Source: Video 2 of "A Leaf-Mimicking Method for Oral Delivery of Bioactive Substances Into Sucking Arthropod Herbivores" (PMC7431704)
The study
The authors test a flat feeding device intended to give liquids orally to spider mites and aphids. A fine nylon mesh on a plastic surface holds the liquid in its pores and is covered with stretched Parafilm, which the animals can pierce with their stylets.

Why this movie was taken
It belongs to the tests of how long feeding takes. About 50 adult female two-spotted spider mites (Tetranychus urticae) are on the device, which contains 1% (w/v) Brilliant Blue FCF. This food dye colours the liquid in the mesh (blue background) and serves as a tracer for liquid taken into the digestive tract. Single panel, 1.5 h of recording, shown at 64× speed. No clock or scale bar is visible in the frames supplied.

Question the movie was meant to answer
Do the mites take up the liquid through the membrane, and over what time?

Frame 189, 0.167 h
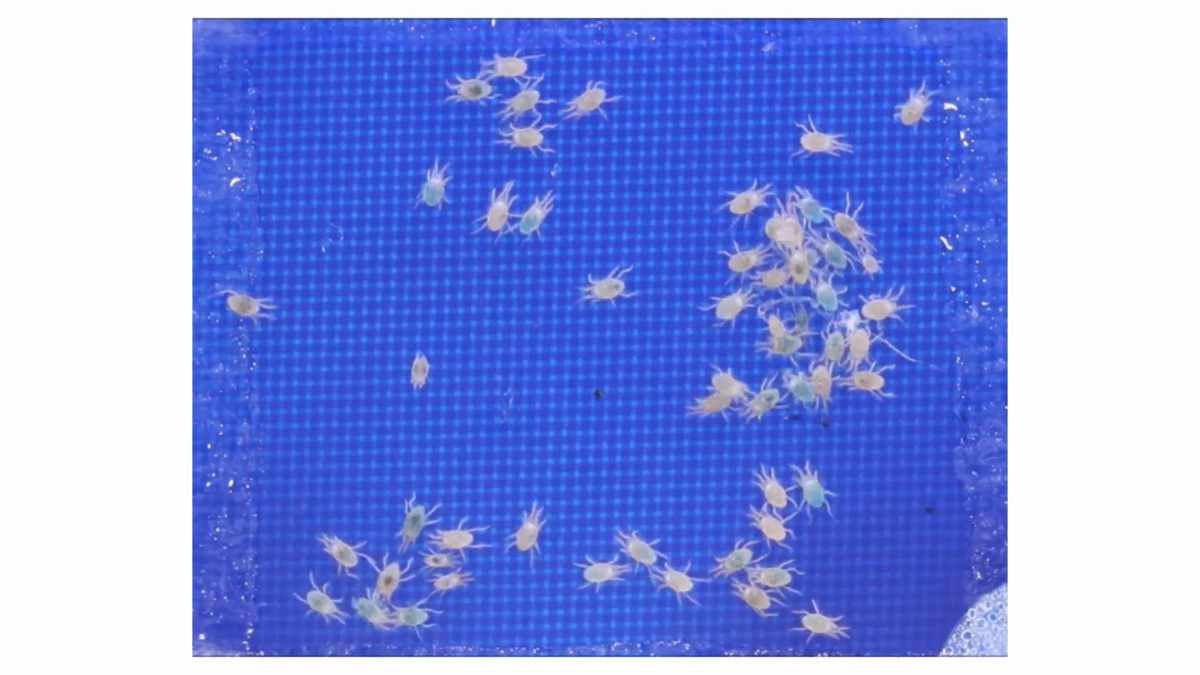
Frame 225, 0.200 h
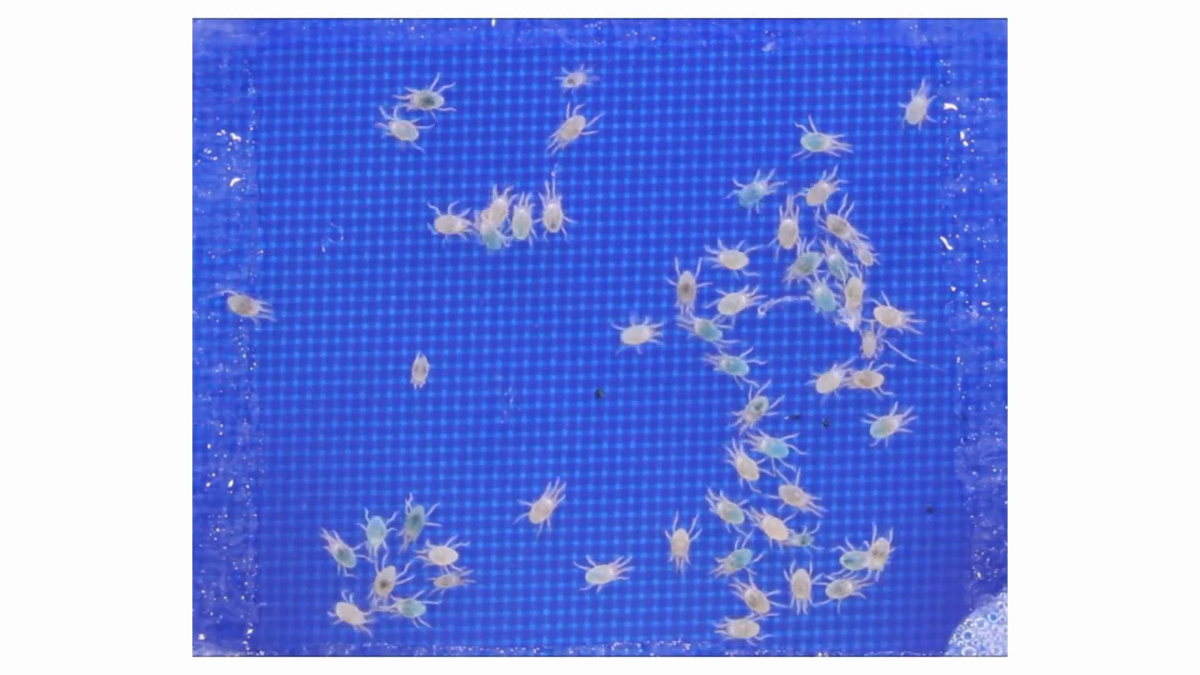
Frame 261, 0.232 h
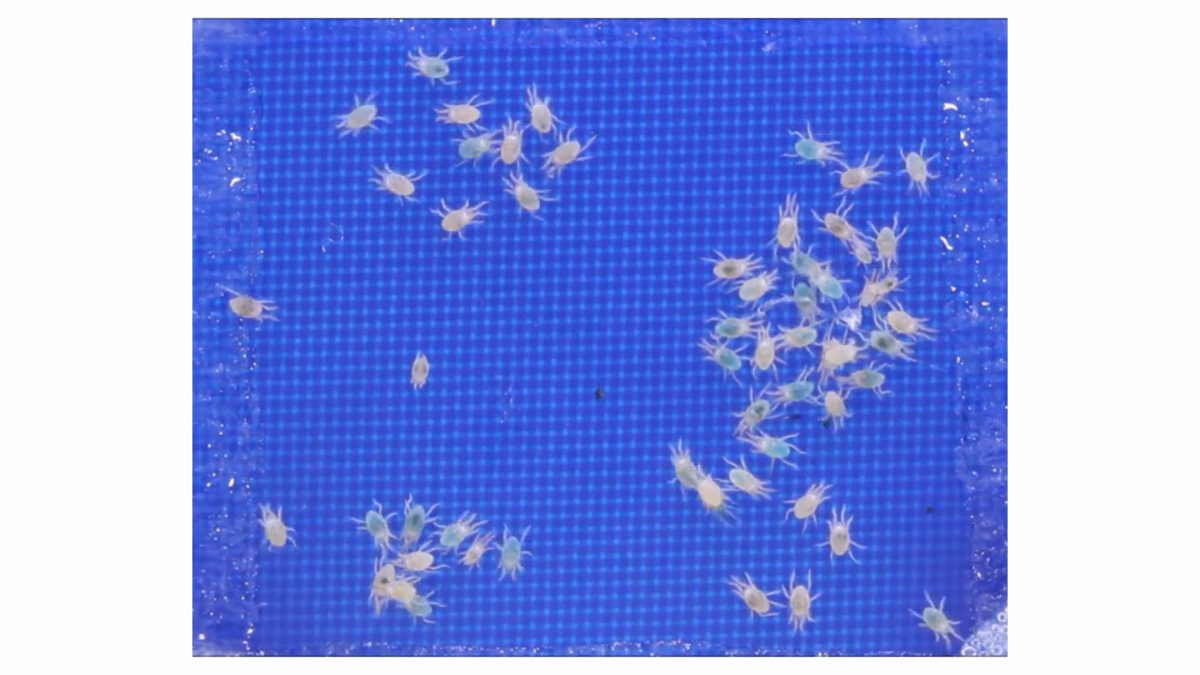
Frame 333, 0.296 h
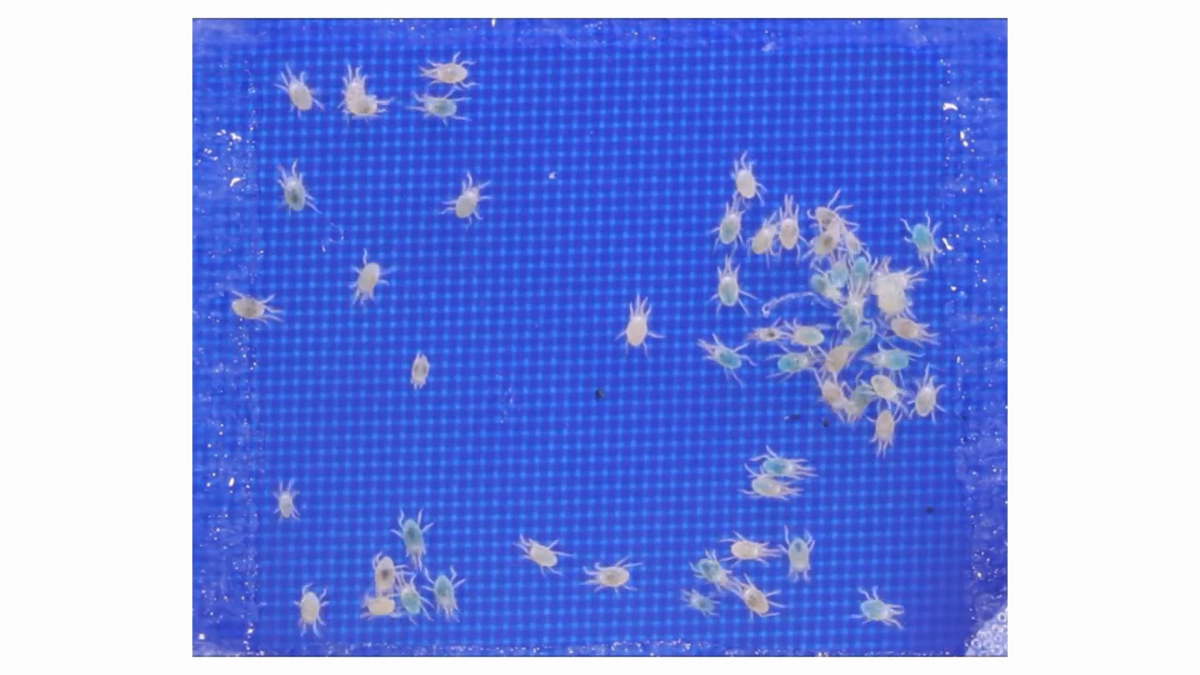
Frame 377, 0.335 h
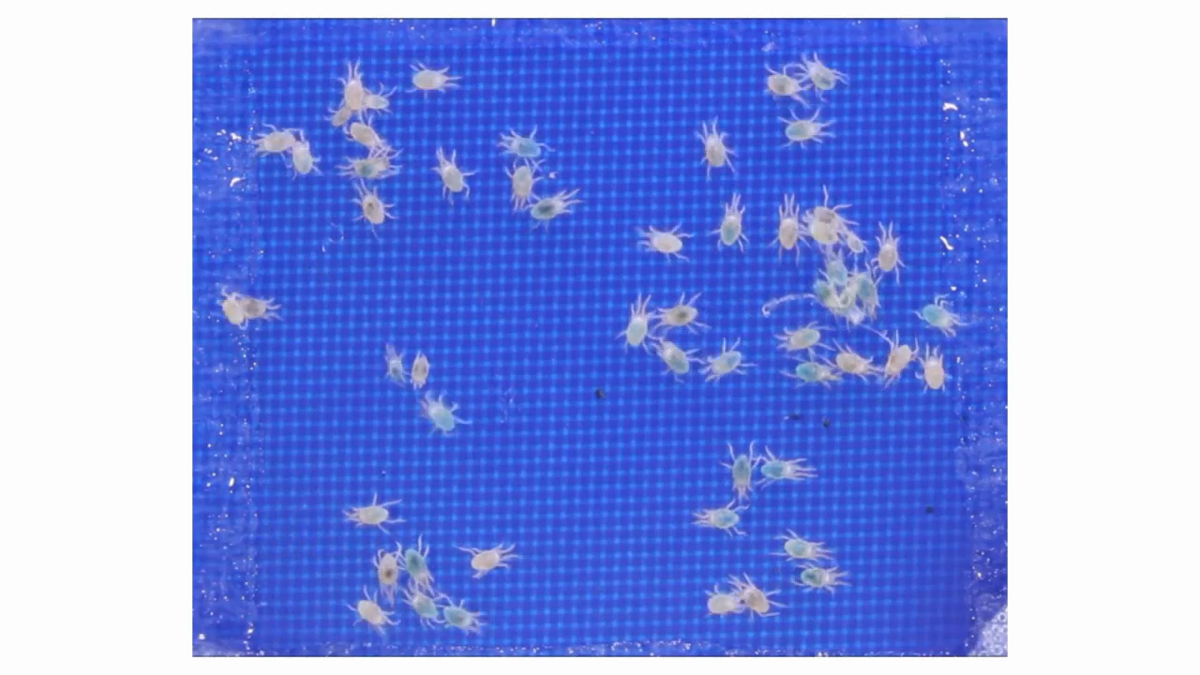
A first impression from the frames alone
Early dyed mites heap up around a fibre and debris, a possible local drinking hot spot. Seen: from about 0.13 to 0.34 h many tinted females are packed on and beside this debris, most clearly as a heap at 0.335 to 0.342 h, while several mites around the heap stay pale. Inference: the fibre may hold walkers by touch, the film there may be thin, punctured or leaking, or mites may reuse earlier punctures. A leak would matter, because some uptake would then not be through intact membrane. The lower group on the far side also holds dyed mites, so this spot is not the only site.

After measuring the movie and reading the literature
No drinking hot spot detected beside debris
In one movie a brief heap of blue-stained spider mites forms beside a scrap of debris, but only 1 of 20 tracked changes from pale to blue happened at the fibre, no more than expected for the time pale mites spent there, although the count is too small to rule out a modest effect.

Spider mites were placed on stretched Parafilm over blue dye, and each turns blue as she drinks. The first reader saw blue females heaped at a scrap of debris with a fibre and asked whether the film there is a drinking hot spot or a leak. Two needed tests cannot be run: inspecting the film for holes, and repeating with a clean fibre. Uptake inside the packed heap could not be tracked.

The heap is real. Between about frames 316 and 388 several blue females stack just above the debris, forming the largest clump in the movie (6842 px), richer in dye than the arena (tinted share by area 0.38 against 0.20). The stated interval is too wide: until about frame 300 the group is loose and mixed, and at 265-301 no bluer than the rest (0.32 against 0.37).

The drinking interpretation is not supported. The reader's own test compares pale-to-blue transitions with time spent. Before frame 386, 1 of 20 tracked transitions lay within 35 px of the fibre (0.85 of 9.31 pale mite-hours; rate ratio 0.52, 95% interval 0.01-3.28), and 6 of 20 within 80 px (0.92, 0.29-2.54). At the heap centre it was 2 of 20 (1.71, 0.19-7.14). Other thresholds gave no clear excess. These counts cannot rule out a modest effect, and tint slopes were somewhat higher in the 35-80 px ring, with overlapping intervals. The first five transitions were away from the fibre, and tint in the heap did not rise while it lasted. No pool or stain is visible afterwards, though blue liquid on a blue field, or a tiny hole, could be missed.

A simpler history fits. In frame 1 a dense pale pile already covers the debris; I infer that some mites were released there. Some drank in this crowd, including one on the fibre. At frame 301 I count six blue females around the site before the pile closes at 307-319, though individuals cannot be followed through it and pale mites join too. The pile then drifted off and came apart by about frame 505 while the debris remained. Later, clumps near the debris became rare (0.02 per frame) and clumps elsewhere common (0.86).

The source paper, in the parts read, does not discuss heaps, debris or feeding place. Group living, thread following and retention on silk are known in this species, and uneven Parafilm stretching is a known source of variability. One arena with one scrap cannot settle cause. I judge ordinary gregarious piling about 75% likely.

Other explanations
1. Thin, punctured or leaking film. About 7%. For: dyed mites converge; the ring and heap-centre figures above allow a small excess. Against: no clear excess of transitions; no pool, stain or widening patch visible afterwards; late background at the heap spot (58, 88, 203) matches a dye-only place on the right (55, 85, 204). A micrometre-scale hole, or blue liquid on a blue field, would be missed.
2. Reuse of earlier stylet punctures or shared feeding points. About 8%. For: compact ring at frames 376-388. Against: no tint gain, and the pile moves. Mouthparts not resolved; untested.
3. Touch or silk-like debris retains walkers without affecting drinking. About 35% as a contributor (overlaps with the main reading). For: long early occupancy by the scrap. Against: mites were already piled there at frame 1, occupancy falls with time, and crowds form along the lower edge without it.
4. Feeding makes mites settle, so tinted mites gather wherever they are. About 30% as a contributor. For: tint near the fibre equals the right-half share. Not tested directly.
5. Colour artefact from overlapping bodies. Under 5% for the heap itself: blue abdomens are visible one by one, though overlap and compression make the tinted share uncertain.

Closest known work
Nearest: PMC3077419 (opened, passages): T. urticae gathers through silk deposition and retention on silk. Same: gregarious piling at a shared spot. Differs: crowded plants, about 24 h, silk balls, no dye or membrane. Left as new: only an example of short-lived piling on a feeding membrane; no new mechanism.
PMC5587541 (opened, passages): females are group-living, follow conspecific threads, and tighten groups under predator cues. Differs: leaf discs, predator cues, small groups.
PMC5501582 (opened, passages): Parafilm feeding of T. urticae with blue dye; reports that uneven stretching of Parafilm adds variability. Same: a membrane-quality concern. Differs: no spatial map, debris or leak found in the passages read.
PMC7431704 (source, opened): same device and dye uptake; nothing found on feeding place.
PMC4961969 and PMC3797074: seen in search only, not opened. Searches found no paper on debris-centred feeding on membranes.

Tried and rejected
The first segmentation missed tinted bodies. A later one counted spurious objects on the white top margin (121 per frame); found on an overlay and removed, giving 54.6 per frame for about 50 mites. Background boxes near the fibre were contaminated by legs, so a 25th-percentile image was used; its early values are still contaminated. Automatic counting of tinted or pale entries to the heap gave 8 events in all and is uninformative; replaced by a by-eye count. Most tracks are very short (median 1 detection), so transition rates rest on near-stationary mites. Confidence intervals ignore dependence between neighbouring mites. Not possible here: inspecting the film, or repeating with a clean fibre.

